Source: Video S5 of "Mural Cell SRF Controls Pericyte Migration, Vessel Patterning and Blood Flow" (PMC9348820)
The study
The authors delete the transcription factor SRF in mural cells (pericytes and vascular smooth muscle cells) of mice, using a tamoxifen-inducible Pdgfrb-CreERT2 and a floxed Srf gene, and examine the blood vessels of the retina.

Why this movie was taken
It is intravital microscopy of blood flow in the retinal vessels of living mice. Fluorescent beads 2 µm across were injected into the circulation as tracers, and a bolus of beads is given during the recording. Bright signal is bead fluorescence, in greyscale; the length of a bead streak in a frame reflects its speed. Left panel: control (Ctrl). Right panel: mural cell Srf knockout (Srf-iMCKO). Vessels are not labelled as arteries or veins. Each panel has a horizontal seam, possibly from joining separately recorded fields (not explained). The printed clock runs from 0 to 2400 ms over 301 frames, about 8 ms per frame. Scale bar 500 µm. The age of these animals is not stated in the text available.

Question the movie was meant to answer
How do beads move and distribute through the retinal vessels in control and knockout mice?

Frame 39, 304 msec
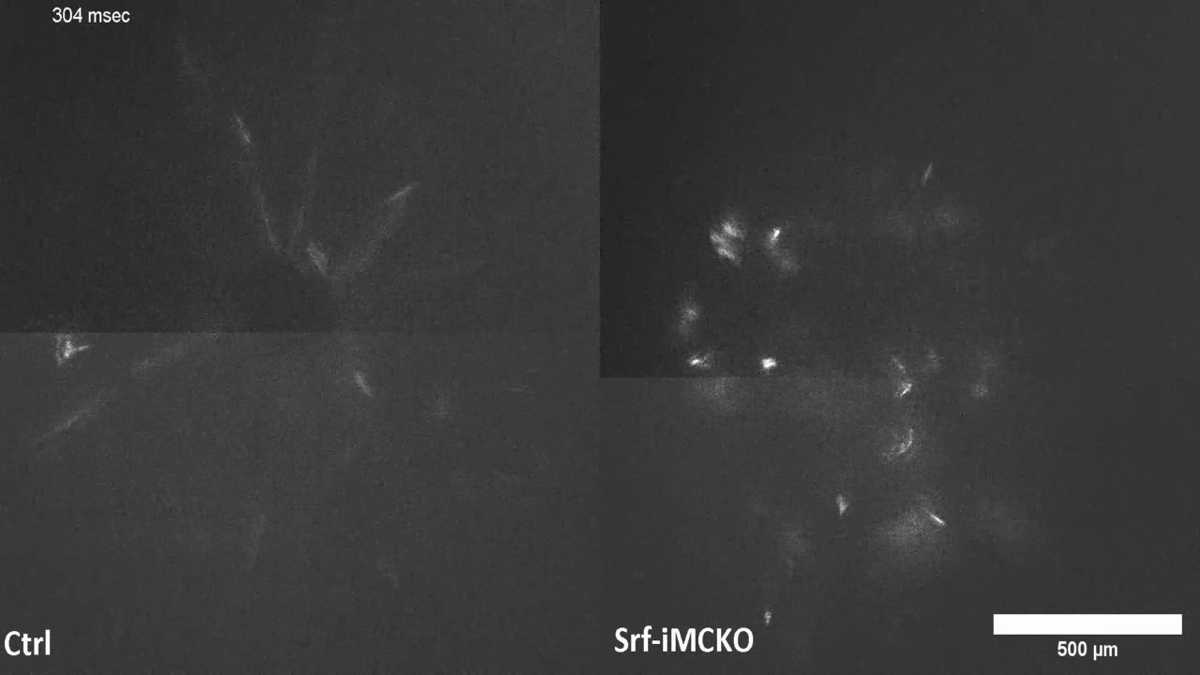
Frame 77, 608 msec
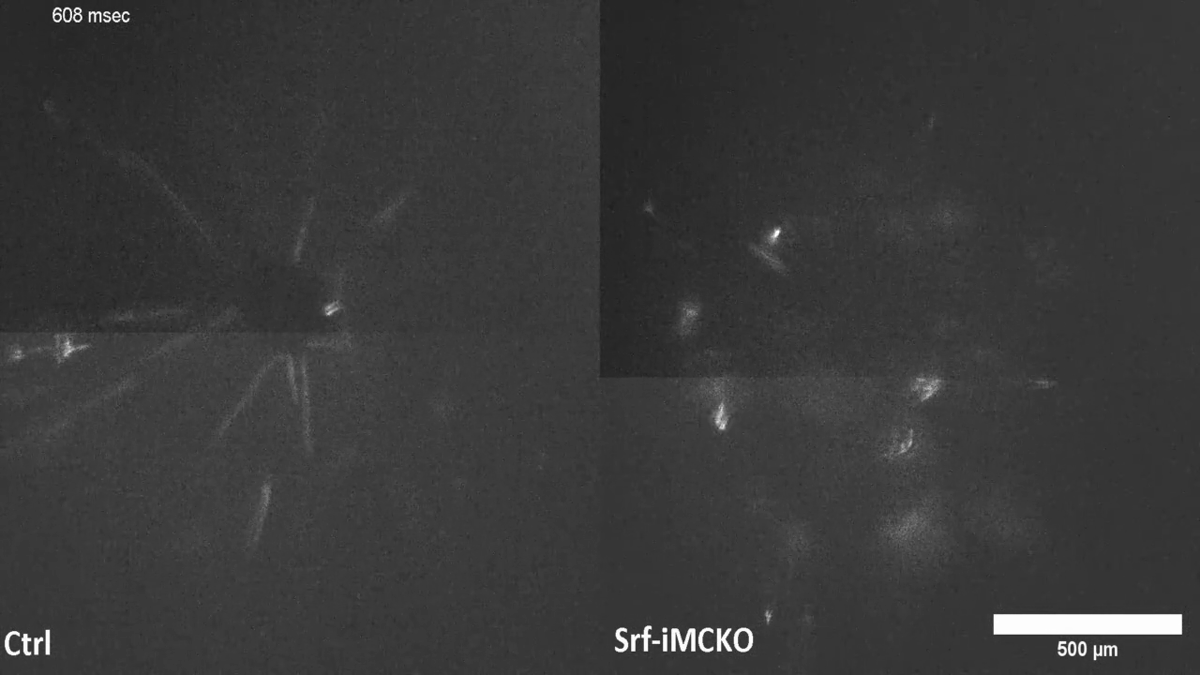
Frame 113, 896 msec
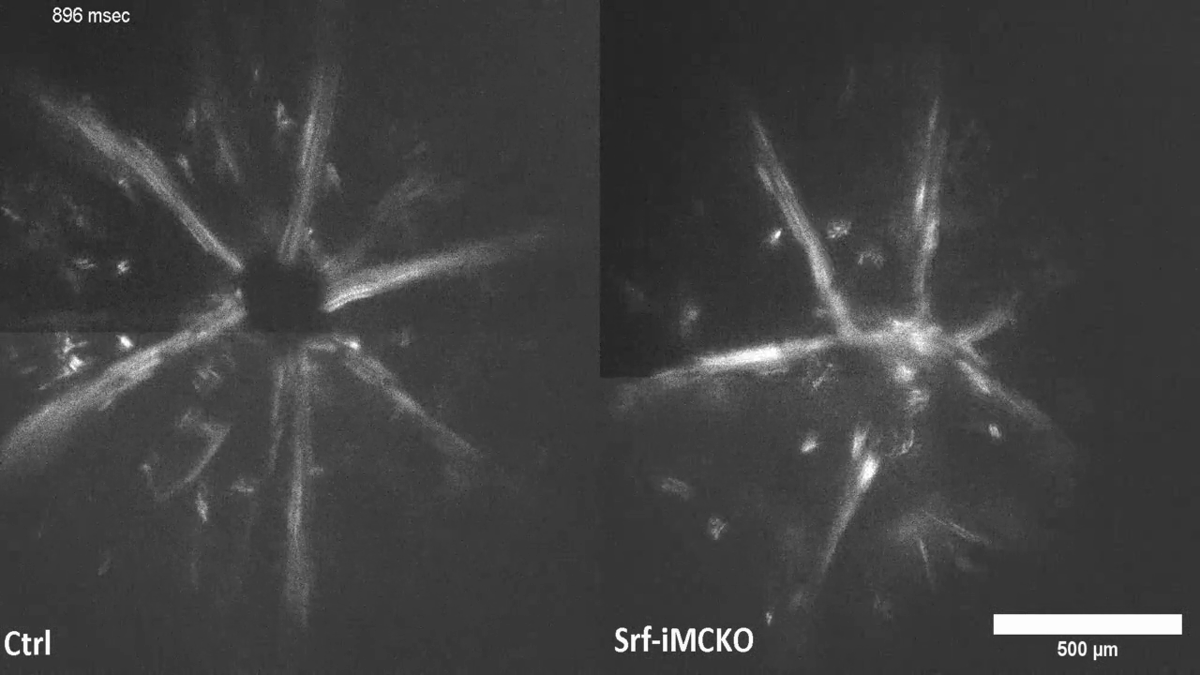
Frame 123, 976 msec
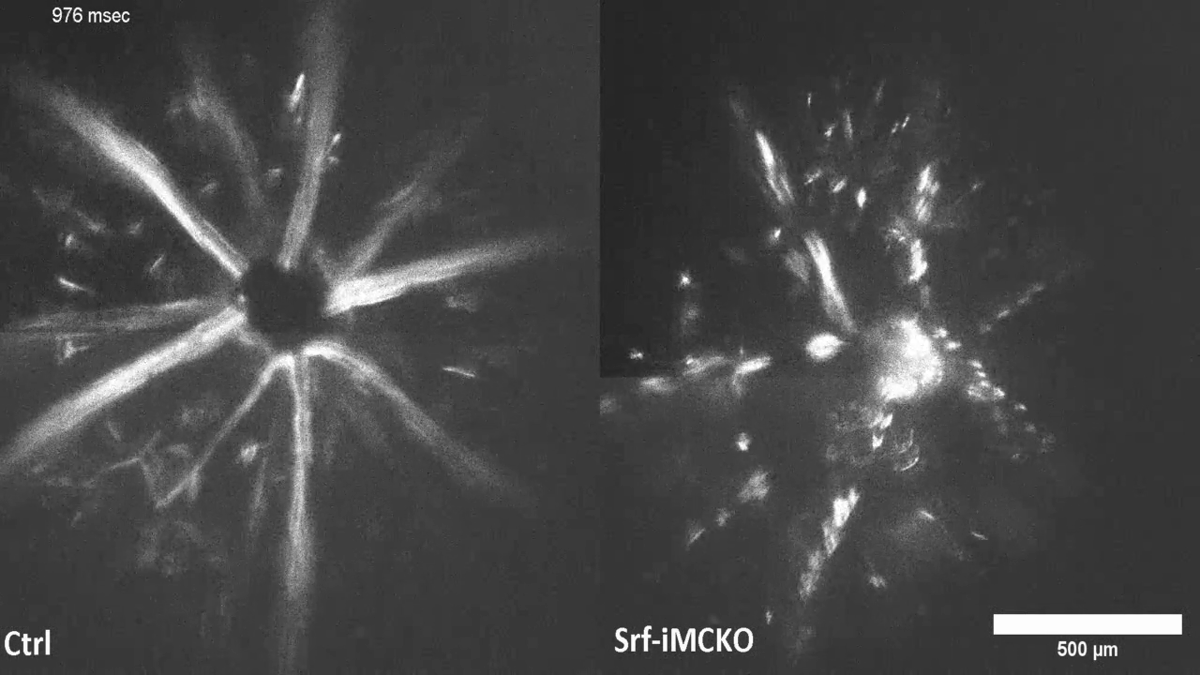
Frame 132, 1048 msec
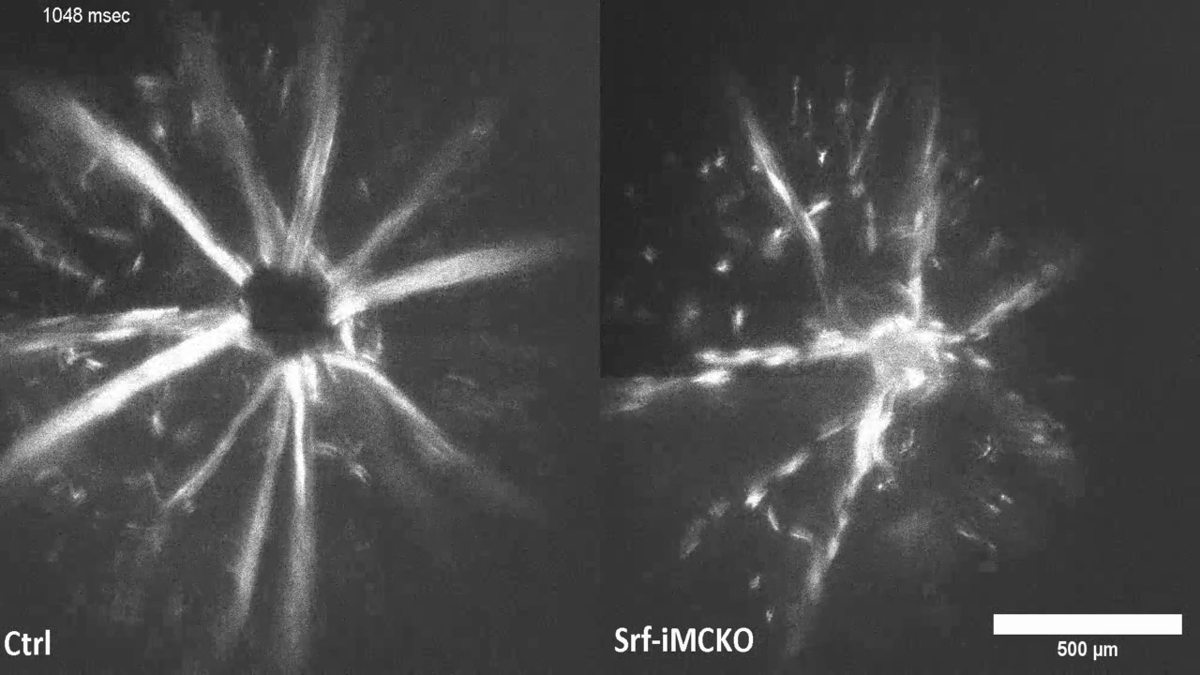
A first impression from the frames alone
Arterial beads alternate between continuous streaks and near-dots with every probable heartbeat. Seen: all trunks with outward bead motion go from rows of compact beads to joined streaks within one or two 8 ms frames, then run down over about 100 ms. Compare the dotted frames 95, 138, 155, 275 and 290 with the streaked frames 112, 129, 172 and 215. The notes time the surges 104-136 ms apart. Sparse beads show them near 220, 336 and 456 ms, before the bolus, so the injection did not cause them. Known: smooth-muscle tone and wall elasticity damp the pressure pulse. Inference: arteries without SRF may damp poorly or feed a bed with altered resistance. A weak heart, low pressure or raised eye pressure could give the same picture in one animal.

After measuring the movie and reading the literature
Knockout retinal arteries surge once per probable heartbeat
In the one mutant retina shown, blood in all five measured arteries surges at a regular, probably heartbeat rhythm, while the control retina shows only a weaker, faster ripple; the paper plots one such surge, and the movie cannot say whether the artery wall, the shunts or a slower heart causes it.

The decisive tests cannot be run: there is no ECG, no pressure record and only one animal per genotype. What follows shows a flow pattern, not its cause.

In the knockout retina, arterial blood does not flow steadily. Trunks turn from rows of compact beads into continuous streaks within a frame, then run down to dots. Bead contrast along five straightened arteries shows 13 surges between frames 112 and 295, 104-136 nominal ms apart, with a peak near 8.4 Hz in 5 of 5 trunks and strong synchrony (r 0.66). Sparse beads show a similar rhythm before the bolus; background does not. Speed itself changes: averaged over 12 beats, displacement falls about 5-fold in one trunk and 10-fold in another; a third was unresolved. Two measures went the other way: streak autocorrelation barely changed, and a gradient ratio agreed poorly between trunks. The observation stands.

The control is not pulseless. Four of five arteries carry a weaker rhythm near 13.3 Hz, and dense streaks may hide part of it. The other bead movie repeats the surge in one of two knockout vessels, possibly in the same animal.

The heart is the probable source. Why the pulse is so deep is open. Low tone and low-resistance shunts fit the paper's pulsating walls and slow mean velocity, yet only one of two knockout veins pulses and the largest does not. A slow heart or low pressure could do the same. Poor damping by the wall is not shown; a wall that moves more should buffer more, unless pulse pressure is higher.

The printed clock is suspect. Beads jump much farther between frames than they streak within one, and 505 and 800 beats per minute exceed the 254 reported under this anaesthetic. Against this, speeds on the printed clock resemble those in Fig 8C. If the panels had different frame intervals, the rate comparison is void.

The surge is in the source paper. Fig 8C plots a knockout artery rising from about 4 to 27 um/ms and back, a vein following, and control between 15 and 29. The passages read discuss mean velocity and wall pulsation, not this pulse. What the movie adds is repetition, synchrony and a control rhythm. I score it as real and essentially plotted: a prompt to compute a pulsatility index with ECG and pressure in several mice, and to check the frame interval.

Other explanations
(1) Slower or weaker heart, or deeper anaesthesia, in this one animal, about 0.3 as the main cause. For: knockout rhythm 8.4 against control 13.3 Hz on the printed clock, ketamine/xylazine. Against: lower mean velocity in all 4 knockouts (Fig 8B), which however does not report pulsatility. Test needed: ECG-matched controls; cannot be run.
(2) Low diastolic pressure or raised eye pressure, about 0.1. Test needed: pressure; cannot be run.
(3) Control pulsation hidden by dense, blurred or fast streaks, about 0.15 as the whole explanation. For: control contrast saturates during the bolus; the dense knockout vessel in S6 also shows no pulse, so density can hide it. Against: sparse pre-bolus control beads show no significant rhythm; Fig 8C shows control at about 15-29 um/ms.
(4) Injection or video artefact, under 0.03: pre-bolus rhythm, clean background.
(5) Clock error, about 0.7; it changes rates, not the existence of surges. For: tracked beads move 23 px per frame (median) but measure 13 px including an intercept of about 10.7 px; slope 0.10 (95% 0.06-0.13, n 46 steps); nominal 505 and 800 beats/min far exceed 254 +/- 35 under this anaesthetic. Against: the slope is biased low by tracking compact beads; displacement speeds on the printed clock (about 2-23 mm/s) resemble Fig 8C (about 4-27 um/ms). If the panels had different frame intervals, the rate difference would vanish.

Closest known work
Nearest opened: PMC9348820, the source. Same recording type; Fig 8C plots the same surge. Left beyond it: the repeat over 13 surges, synchrony in 5 of 5 trunks, the control rhythm and the venous pulse in 1 of 2 veins, all from one animal per genotype.
PMC10390160 (passages opened): heart rate 254 +/- 35 beats/min in mice under ketamine/xylazine; used only to test the clock.
Not opened: PMC6516827 (abstract opening seen; single-cell blood flow in all vessel sizes of normal mouse retina; I recall cardiac pulsation there but did not check). PMC11182162 (abstract opening seen; retinal arterial-venous pulse delay with carotid-cavernous fistula in patients). PMC7710269 (abstract opening seen; pericyte Notch loss and arteriovenous malformations; pulse flow unchecked).

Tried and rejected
Gradient-ratio metric: same peak, weak agreement (r 0.29), irregular timing. Streak autocorrelation by phase: 5-7 px throughout, did not show the lengthening; bead width probably dominates. Cross-correlation failed in A2 and in early systole. S6 left knockout vessel: no 8 Hz peak. Rejected as causes: bolus, seam phase, duplicated frames, global flicker. Not done: wall diameter in S4, comparison with other animals, ECG gating. Ten searches found no closer paper, but only titles and abstract openings in the open literature were covered.

